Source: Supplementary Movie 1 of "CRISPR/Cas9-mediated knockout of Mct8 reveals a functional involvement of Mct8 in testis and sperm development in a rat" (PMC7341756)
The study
The authors made Sprague-Dawley rats lacking Slc16a2, the gene for the thyroid hormone transporter MCT8, and compared growth, thyroid hormone levels, testis and sperm between knockout males and wild-type littermates.

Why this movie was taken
It belongs to the computer-assisted semen analysis (CASA) of sperm from the cauda epididymis, done at postnatal day 49. This file should be the wild-type (Slc16a2+/+) sample; a companion movie shows Slc16a2-/- sperm. The assignment rests on file order, as nothing is labelled in the frames. Sperm were released through a small cut in the caudal epididymis, diluted in pre-warmed M2 medium at 37 °C, loaded on a 2-chamber counting slide and imaged on an Olympus BX50 microscope. One panel, 165 frames, 640 by 480 pixels. No fluorescent marker or stain is described; sperm look bright on a dark background, and the coloured fringes are not explained as a label. The large bright objects are not identified. Frame interval and scale are not given.

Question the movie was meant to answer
How do sperm of this genotype move, and how many of them are moving?

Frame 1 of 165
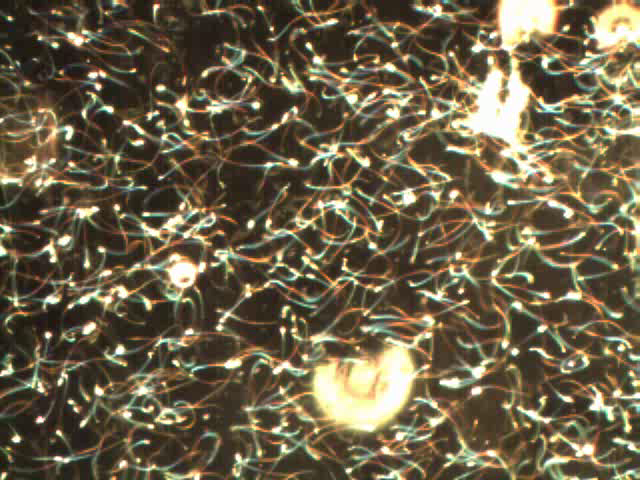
These are rat sperm just released from the cauda epididymis, where mature sperm are stored almost motionless. Each cell has a hooked head carrying the DNA and a very long flagellum. Dynein motors bend the flagellum by sliding microtubule doublets against each other, using ATP from midpiece mitochondria and from glycolysis along the tail. From other work, leaving the acidic, bicarbonate-poor cauda fluid for a medium with more bicarbonate and calcium activates soluble adenylyl cyclase, raises cAMP and PKA activity and switches on beating [PMC9452739].

MCT8 carries thyroid hormone across cell membranes, and that hormone helps set Sertoli cell maturation and so sperm production. The experiment asks whether losing MCT8 alters motility; this sample, presumably wild type, gives the baseline. At day 49 the rats are barely past puberty, so these are probably among the first sperm to reach the cauda.

The release has yielded a dense, largely dispersed population: bright heads and curved tails cross throughout, pointing in many directions, with no shared heading. Tails hold varied bends, and some look faint or smeared, which could mean beating during the exposure or simply lying out of focus. One dense mass may be agglutinated sperm or tissue. The large round body is probably not part of the sample, because the same shape lies in almost the same place in the companion knockout movie; the smaller ones could be bubbles or droplets. A single frame cannot show how many cells swim.

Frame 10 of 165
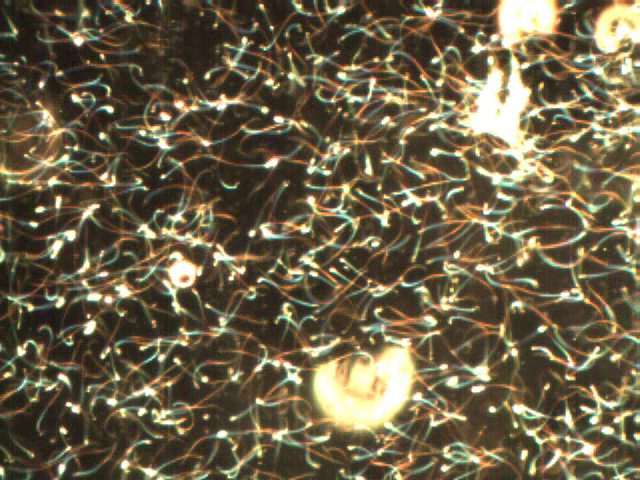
Most of these sperm have switched on their motility and are swimming under their own power. Across nine frames heads leave their places and the tangle of tails rearranges. Neighbouring cells move in different and even opposite directions past others that stay in place, which bulk flow of the medium could not produce but independent swimmers would.

Many tails also change curvature, some passing through deep C-shaped bends, which fits dynein activity alternating between opposite sides of the axoneme. Rat flagella are long and stiffened by thick outer dense fibres, so large, slow bends are expected; these bends alone do not show hyperactivation.

A minority keep nearly the same position and shape, including pairs of heads near the large round body. They may be dead, not yet activated, or stuck to the glass. Tails fringing the dense mass shift while the mass stays, so some sperm there are probably tethered yet beating. Crowding makes individual tracks and a motile percentage uncertain.

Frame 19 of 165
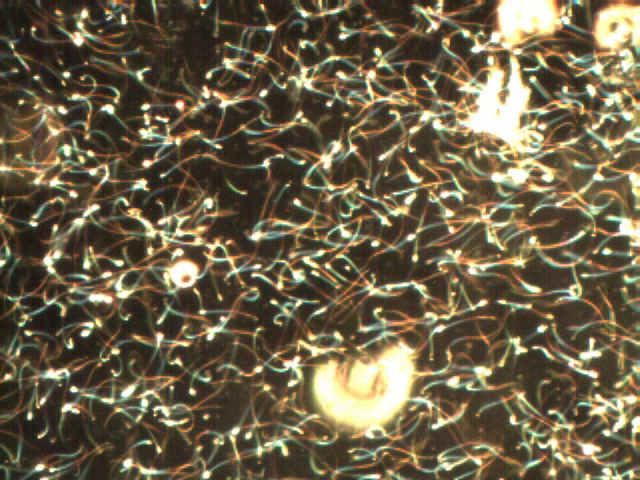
The sperm are sustaining their motility: heads keep moving to new places and free tails keep re-bending, with no sign of slowing. Their flagella therefore appear to have enough ATP for continued dynein cycling, although the movie measures neither. Some cells change curvature visibly even between neighbouring frames, so beat frequency cannot be read reliably here.

The non-swimming minority is now clearer, and part of it is beating. Among a few tails lying side by side above the large round body, heads stay put, yet a hooked cell among them straightens its tail and bends it again while others cross over it. Adhesion at the head stops travel but lets a live tail beat, so at least this cell is probably stuck rather than dead. The paired heads beside that body also remain, and their state is less clear. Tails around the dense mass keep rearranging while its core stays still, supporting tethered but active sperm there too, though free swimmers passing by could add to that movement.

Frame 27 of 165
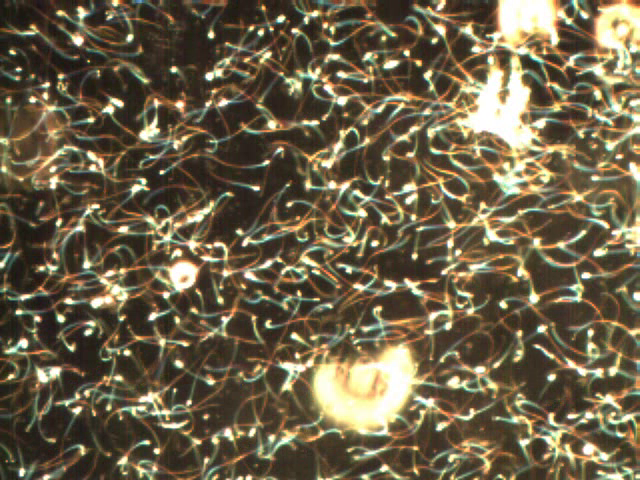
The sperm keep swimming independently, and free cells again exchange places without a shared direction. Their flagella re-bend as they go: in the open gap between the small round body and the dense mass, one curved tail first deepens into a U and then flattens while its head makes only a small advance. Active bending therefore does not always give much net progress, perhaps because of neighbours, the glass or that cell's beat pattern.

Near that gap, several cells overlap in a compact group that stays in place while tails around it change shape. They may be briefly entangled or beginning to agglutinate, though cells crossing at different depths could look similar.

The side-by-side tails above the large round body change less in this interval than before. Since a cell there was bending earlier, a quiet spell fits sperm held at the head better than a group of dead cells. Changes across the whole field come in uneven steps, probably from frame timing, so apparent pauses should not be read as sperm stopping.

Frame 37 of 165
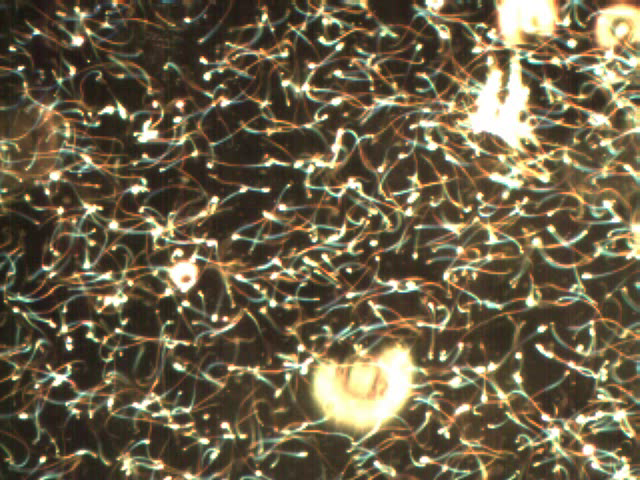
The free sperm keep swimming in independent directions, but one small group near the centre now looks mechanically linked. Its cells stay together, lengthening into a nearly straight bundle and then recurving into a hook with little net travel. That persistence makes chance crossing less likely and favours adhesion or entanglement, with active flagella probably bending the whole bundle. It does not show why they stuck; dense suspension and surface contact are plausible reasons.

In the open gap beside the group, two tails flatten from curved towards straight. The lower cell's head barely advances, so its axoneme may still be bending while its head is held by the glass, or its beat simply yields little thrust. Another sperm swims up to it and ends with its head against the held cell, showing how free swimmers can come to overlap with stuck ones.

The tails above the large round body arch into new curves while heads there stay in place, supporting tethered but live sperm, though passing swimmers may contribute. A wavy sperm beside that body keeps roughly its place and shape, making it a better candidate for an immotile or fully stuck cell.

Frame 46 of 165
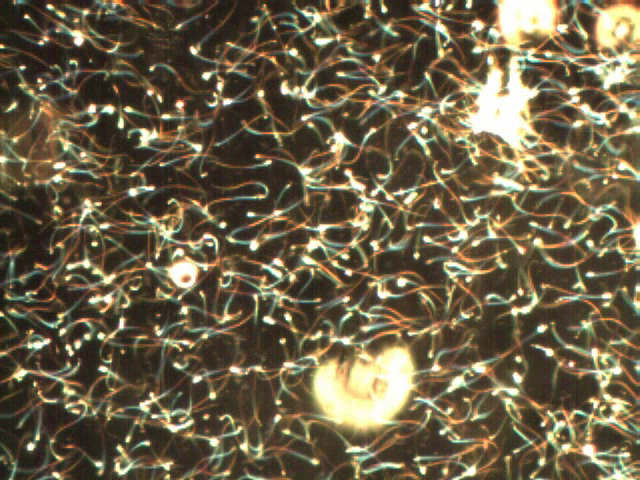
The linked sperm near the centre are still held together, but their flagella now seem to beat partly out of step. The hooked bundle frays into several blurred strands, which then converge on one compact bright point, having hardly moved. The point is too crowded to show whether heads or flagella meet there; a strand hanging below it ends in a small bright tip that may be a head, so the cells need not all be joined head to head. Each axoneme still bends independently, so thrusts in different directions would largely cancel. A neighbouring chain of overlapping cells also reshapes without dispersing, perhaps a second small agglutinate, though crossing swimmers could add to it.

Around them, free sperm keep changing places. In the open gap beside the group, one tail folds into a hairpin, a deep bend that a long flagellum can form but too isolated to indicate hyperactivation.

Just beyond the knot, a nearly straight tail and a neighbouring head keep their places throughout, as does the wavy sperm beside the large round body. These are probably immotile or fully stuck cells, a clear minority among active neighbours.

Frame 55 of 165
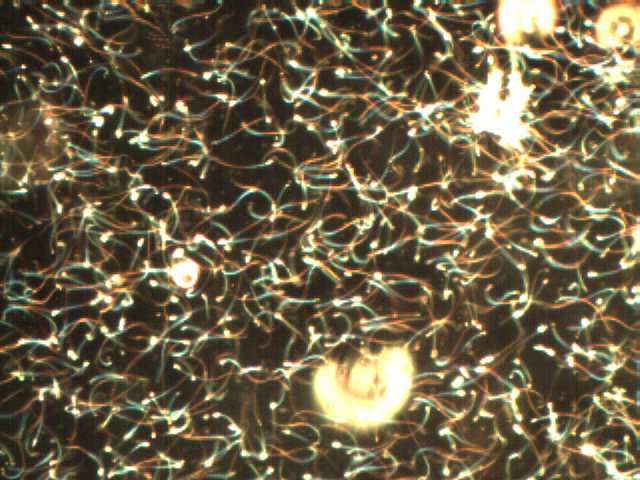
Both groups near the centre stay linked while their flagella keep beating, but they seem to be held differently. In the radiating knot, strands flatten and spread again around a meeting point that stays in place. At least two bright heads lie at the outer ends of strands, one hanging below the knot and one to its side, and neither swims off. Those cells are therefore probably caught by their flagella, or fixed to the glass at the head with tails entangled, rather than joined head to head. The neighbouring chain spreads out: its lower heads thin out, leaving a nearly straight stretch with curved tails at its end. It stays in one piece, so adhesion or entanglement is likelier than swimmers merely crossing.

In the open gap, the hairpin gives way to a broader arch beside a head that hardly moves, as expected if deep bends relax within the beat, though overlap makes that tail's identity uncertain. The straight sperm below the knot remains rigid, strengthening the case for an immotile or fully stuck cell. Elsewhere, free sperm keep changing places with no sign of slowing.

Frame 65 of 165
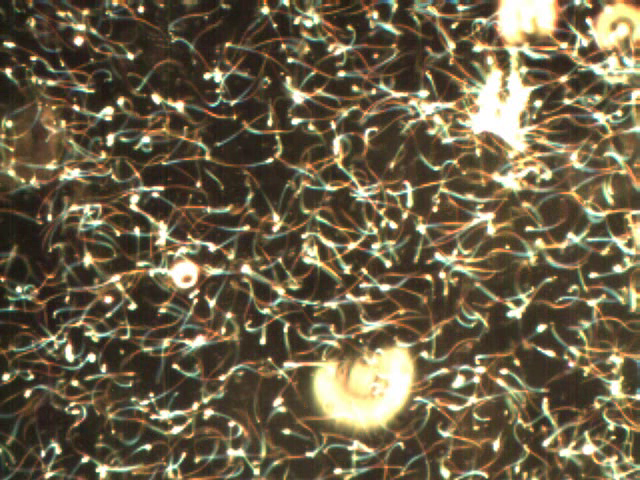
The chain of sperm near the centre is still physically connected, and its own flagella keep reshaping it. Its nearly straight stretch extends into a string of heads, gathers around a bright cluster at its lower end, then bends at the top as the tails below splay out, all with little net travel. Probably these cells remain adhered or entangled while their flagella pull in competing directions.

In the open gap, the arched tail unrolls to nearly straight while its head advances only slightly. This favours a live sperm held at or near its head over one lacking motor activity. The neighbouring knot also stays anchored while its tails rearrange, and tails fan out again from the edge of the dense mass.

The straight cell below the knot and the wavy one beside the large round body still show no clear bending. Around them, free sperm keep changing places, so limited progress reflects tethering in some cells and apparent inactivity in others.

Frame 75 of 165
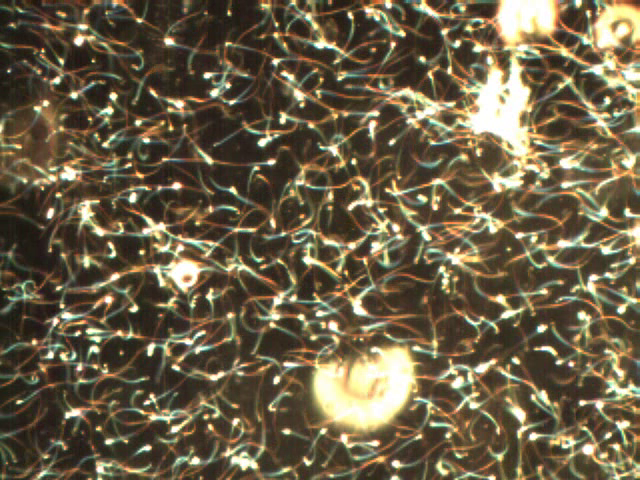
The linked sperm near the centre remain connected, and their flagella keep reshaping the group without carrying it away. Heads in the chain gather into a compact cluster, then spread into a slanting string, while the tail at its upper end curls almost into a loop and reopens as a hook. Such tight bending with little travel fits an active axoneme working against a head held by adhesion or entanglement. Overlapping neighbours could exaggerate the loop, so it is not evidence of hyperactivation.

To the lower right of the chain, several sperm draw together into a short stack of heads. This may be another forming agglutinate, but it needs to persist to rule out crossing swimmers. The radiating knot, meanwhile, has thinned, so some of its cells may have been loosely held or only passing.

The straight sperm just below the knot stays straight and in place despite this activity, still most likely immotile or stuck along its length. Free sperm around it keep changing places, with no visible decline in motility.

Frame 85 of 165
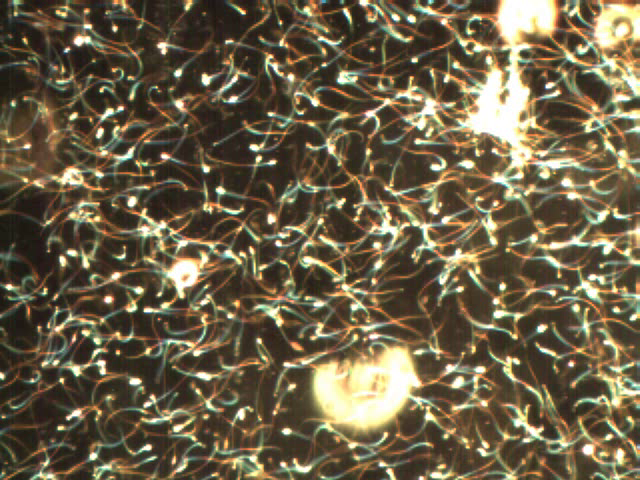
Small groups of sperm are staying anchored while their flagella keep beating, so part of this motile population is spending its effort without travelling. Below the dense mass, one group holds its central point while the heads hanging from it draw into a compact clump, separate and end as a slanting string, with tails now spread like a star. Near the edge of the field level with the lower end of the mass, a second hub also stays put as the tails around it rearrange. Attachment near the heads probably leaves the axonemes free to bend, with their thrusts opposing one another.

In other work, Norway rat sperm can form groups that swim together, perhaps helped by the hooked head. These clusters do not advance, so agglutination or sticking to glass fits better than cooperative swimming.

Between the mass and the star, a Y-shaped pair or small group barely changes, making it probably stuck or inactive, while free sperm keep exchanging places around it. The short stack I suspected earlier cannot be followed reliably through the crowding, so it remains unconfirmed.

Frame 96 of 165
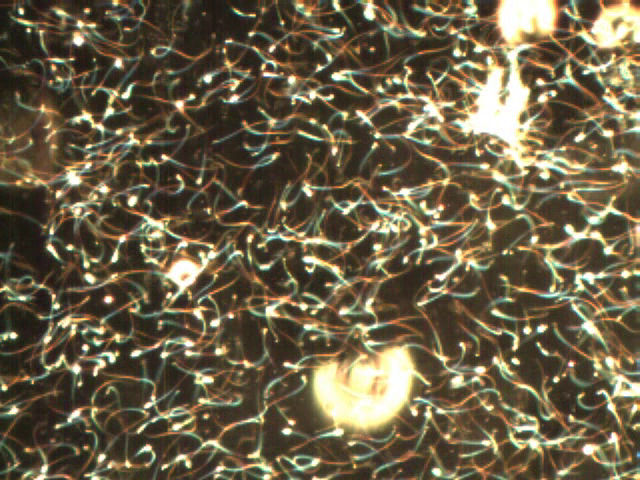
Several small clusters of sperm are still beating without travelling. Below the dense mass, the star-shaped group gathers into a short bright bar with tails fanned to one side, spreads out again and ends thinner, with fewer tails distinct, while its hub stays in place. Changing curvature fits axonemes bending against a shared attachment. The thinning could mean that a cell or two swam free or that tails left the focal plane, and I cannot tell which.

A similar hub just to the other side of the mass stays anchored as its tails arch and reopen. At the lower edge of the mass itself, tails draw into a comb-like fringe, strengthening the case for tethered but active sperm there.

Between mass and star, a branching junction keeps its place but one branch now curves; if this is the Y-shaped group, "stuck" fits it better than "inactive". Free sperm still change places among these clusters, with no visible loss of motility.

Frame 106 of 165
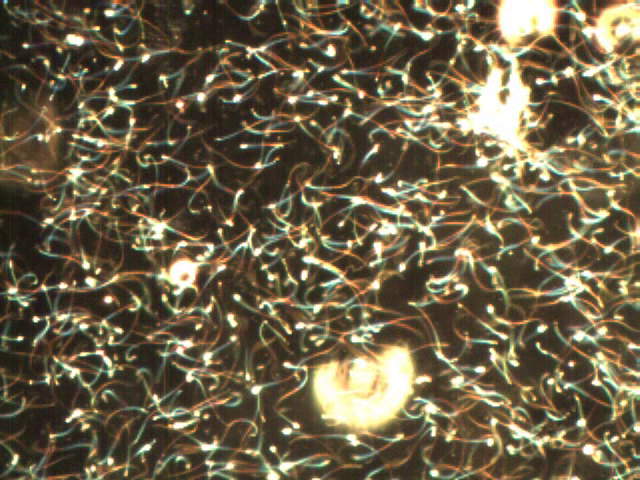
Around the small round body, the sperm show both free swimming and a local knot that beats without travelling. Just above the body, a loose ring of heads and tails draws into a compact, star-like cluster by mid-interval and stays there, while its tails keep changing curvature. Heads probably adhere or entangle while each axoneme goes on bending, as in the earlier hubs, though tails coming into focus could add to the apparent tightening.

Farther from the body, two heads come close and then share a Y-shaped junction that lasts to the end of the interval. This may be a new head-to-head contact, but crossing at different depths remains possible.

To the other side of the body, a long, gently curved sperm keeps nearly the same place and shape, so it is probably immotile or stuck along much of its length. Free neighbours still exchange places in varied directions, with no visible loss of motility.

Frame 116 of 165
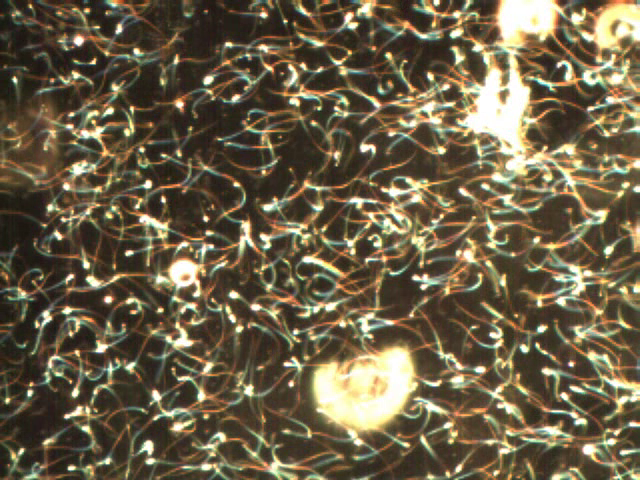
Sperm with fixed heads keep beating beside others that swim freely, and one lone cell in the central open gap shows this clearly. Its head holds one spot while its tail opens into a fan of faint arcs, as expected from an axoneme bending against a head anchored to the glass. Nearby, a nearly straight tail curls into a broad C and then rearranges again. Another cell appears to curl into a tight hook just behind its head and keep it, though in this crowd it could be a newcomer.

The possible head-to-head junction seems to persist, its heads gathering into a bright clump with splayed tails, which makes adhesion or entanglement likelier than chance crossing. The star above the small round body now looks more like a loose slanting string, so its binding may be weak or temporary.

A thick sperm or side-by-side pair near the centre stays put, arching only slightly, and the long curved cell beside the round body persists, both probably largely stuck. Free neighbours still exchange places, so motility is sustained.

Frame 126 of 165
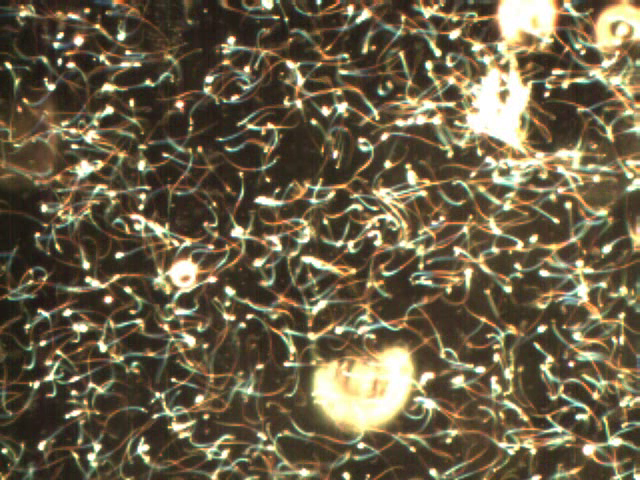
Sperm beyond the large round body show how an anchored group can keep beating without travelling. About level with that body and toward the edge of the field, a brush-like cluster keeps its bright hub while its tails, at first swept mostly to one side, spread into a star, narrow and fan again. Heads are probably held together or to the glass there while each axoneme bends on its own, so the thrusts do not add up.

Between this cluster and the body, several cells lie almost parallel and barely shift, yet a hooked tail beside them holds its tight curve before opening into a broader arch at the end. That late change argues against a dead cell, unless a newcomer has replaced it. Next to the body, a looped sperm also stays in place and only loosens slightly, so it is probably stuck or weakly active.

Free neighbours still exchange places in varied directions. The thick cell or pair near the centre has flattened from its slight arch without moving away, so it may retain some bending.

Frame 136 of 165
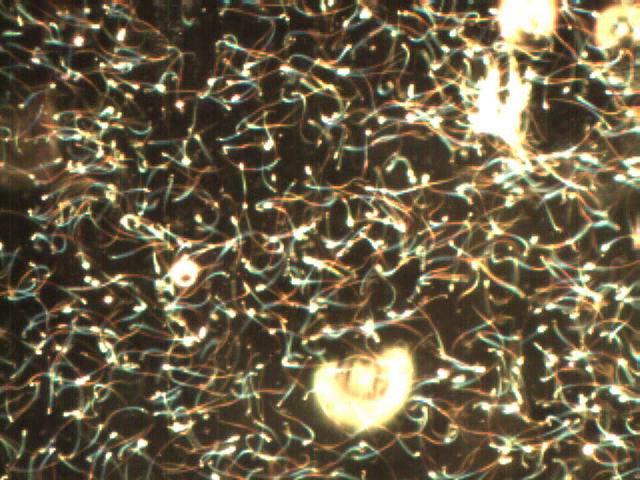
A sperm that held a tight hook in the open space below and to one side of the dense mass has probably released its bend. The hook gives way to a broader arch early on, and a nearly straight tail then hangs from almost the same spot to the end. Dynein sliding that relaxes or reverses would unbend a live flagellum this way while the head stays held, though a newcomer could have taken its place. A different tail nearby ends in a hook, so deep bends come and go rather than spread through the population.

Just below, a sheaf of side-by-side tails stays together while its strands shift and fan, as expected of cells adhered or entangled but still beating. The thick cell or pair beneath it now shows no clear bending, so my suggestion that it retained some activity is weaker; it is probably inactive or stuck along its length.

Free sperm still change places in varied directions, with no visible decline in motility.

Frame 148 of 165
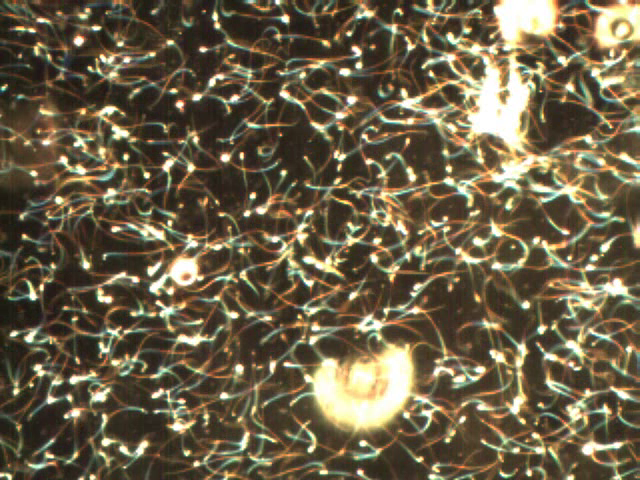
Anchored sperm beyond the large round body are bending through large beat strokes without gaining ground. Beside a star-like junction between that body and the dense mass, one flagellum goes from gently curved to a broad C in the second half of the interval while its ends shift little, as expected if dynein sliding builds up on one side of the axoneme. Just next to the body, the link between two held cells arches up mid-interval and then relaxes, so these cells are attached but probably not inactive.

The brush-like cluster near the edge keeps its hub while its tails gather into a bright bar, splay and gather again, supporting lasting attachment near the heads. In the open space between, a sperm comes into view by mid-interval, and its head then hardly advances while its tail reshapes. It may have swum in and met the glass, or risen into focus.

Free cells elsewhere keep changing places, with no visible loss of motility.

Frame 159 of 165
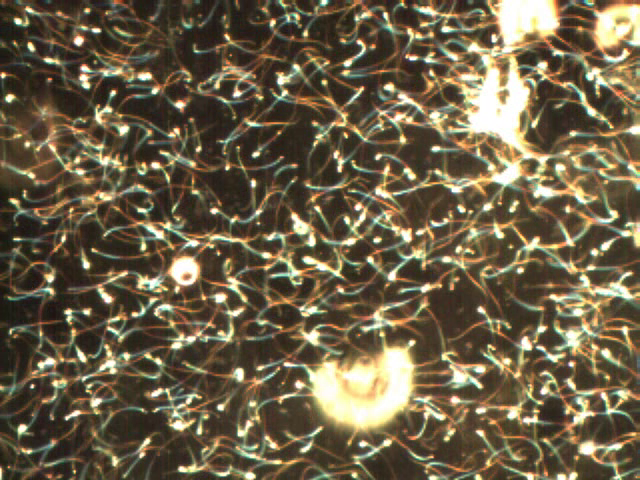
Sperm beyond the large round body are still beating against fixed attachments, and one group there is probably drawing closer together. The linked cells beside the body gather from a loose row into a compact bright clump by mid-interval and keep it, while their outer tails shift, so the heads are likely adhered or entangled. Just above them, a long arched sperm keeps its head position and almost its whole curve, making it a good candidate for an inactive or fully stuck cell.

In the open space, the recently arrived sperm holds its head nearly still while its tail re-bends, which favours capture at the glass over drifting through focus. The brush-like cluster looks thinner by the end, and just below it tails radiate from a bright, star-like knot. Cells may have changed partners or simply crossed there, so one appearance does not establish a new agglutinate.

Free neighbours keep exchanging places, with no visible loss of motility.

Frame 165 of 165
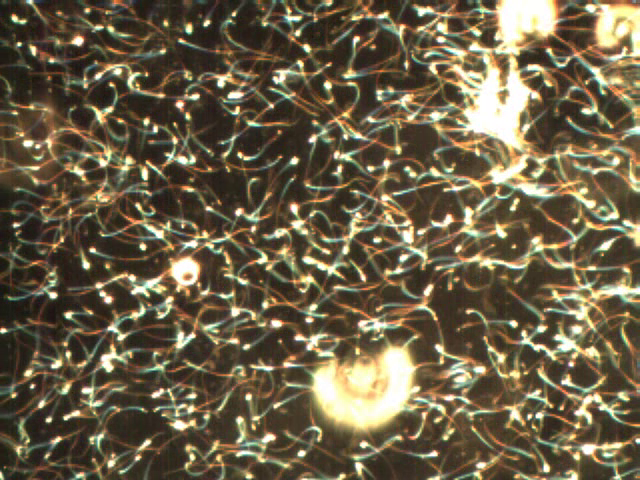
The sperm are still motile as the movie ends, and the recently arrived cell in the open space beyond the large round body supports capture at the glass. Its flagellum folds into a hook, straightens and curves again while its head barely moves, so its axoneme can probably reverse its bend without producing travel. Nearby, a narrow hairpin holds for several frames and then seems to open, though crowding makes its identity uncertain. The clump I described beside the body loosens into smeared strands at the same place, so its tightening was probably part of the beating rather than firmer adhesion. The arched sperm just above it keeps nearly the same curve, still likely inactive or fully stuck.

Elsewhere, free cells keep changing places in varied directions. Over the whole movie, this presumed wild-type sample shows widespread, sustained motility, with tethered beaters and a few apparently inert cells. Crowding and unknown timing prevent a reliable motile percentage or speed, and any effect of MCT8 needs the companion sample.

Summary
Rat sperm swim by dynein-driven sliding of axonemal microtubules, which bends a long flagellum stiffened by outer dense fibres. Other work shows that leaving the cauda for a medium richer in calcium and bicarbonate activates beating through cAMP and PKA [PMC9452739]; the movie shows only the resulting movement. Frame 1 showed a dense population pointing in many directions. By frame 10 many cells had changed place, moving in all directions past others that stayed still, so the sperm were propelling themselves rather than being carried by flow. Free cells kept moving in varied directions through frame 165, and the rate at which the field rearranges was the same at the end as at the start. Others bent their tails without travelling: linked sperm near the centre (frames 37–75), star-shaped groups near the dense mass (85–96), single cells with held heads (116, 159–165) and a brush-like cluster beyond the large round body (126–148). A few cells showed little or no bending and were probably inactive or fully stuck. Crowding makes identities across long gaps uncertain. Frame interval is unknown, so these times are frame numbers only.

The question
The movie answers this partly. Many of these presumed wild-type sperm move, probably most, swimming independently with large tail bends (frames 1–10, and throughout to 165). Only about a fifth of head positions are still occupied by a head ten frames later. That fifth mixes sperm that beat while held at the head or in groups (46–75, 85–96, 148–165) with a few that stay nearly still (46–65, 159–165). In the companion knockout movie about nine in ten head positions are still occupied after the same number of frames, only scattered cells beat, and the field is sparser. The contrast is large, but these are not motile percentages: crossing tails and changing focus break tracks here, and without frame interval and scale I cannot give speed, beat frequency or progressive percentage. Deep bends do not establish hyperactivation. Genotype rests on the captions matched to file order. One field per genotype cannot show that losing MCT8 causes the difference, since time since release, temperature or handling could also still sperm; that requires counts across animals.

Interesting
1. Some sperm groups beat around a fixed hub without advancing (frames 46–75, 126–148). In other work, Norway rat sperm groups lock together at the heads, not the flagella, and swim faster than single sperm [PMC1764683]. Here the groups stay put, and in one knot heads lie at the outer ends of strands (50–57), so agglutination, entanglement or sticking to glass fits better than cooperative swimming. I am fairly sure of the tethered beating, unsure of its cause. Dilution, coated slides and close-up imaging of the contacts would separate these.

2. Sperm with nearly fixed heads form hooks or hairpins that later open (136, 165). Adhesion may therefore hide working motors, and counting them as non-progressive could confuse surface contact with poor motility. The same caution applies to the still sperm of the companion sample, though most of those do not bend either. I am moderately sure, since newcomers may replace cells. High-speed tracking of sparse sperm, with a viability dye, would test it.

3. Sperm are abundant and motile at a stated age of 49 days, when the first wave would generally only just be reaching the cauda. This could mean early maturation or a difference in recorded age. The abundance is clear; the interpretation is tentative. Check the records, then compare testis histology and caudal counts across ages.

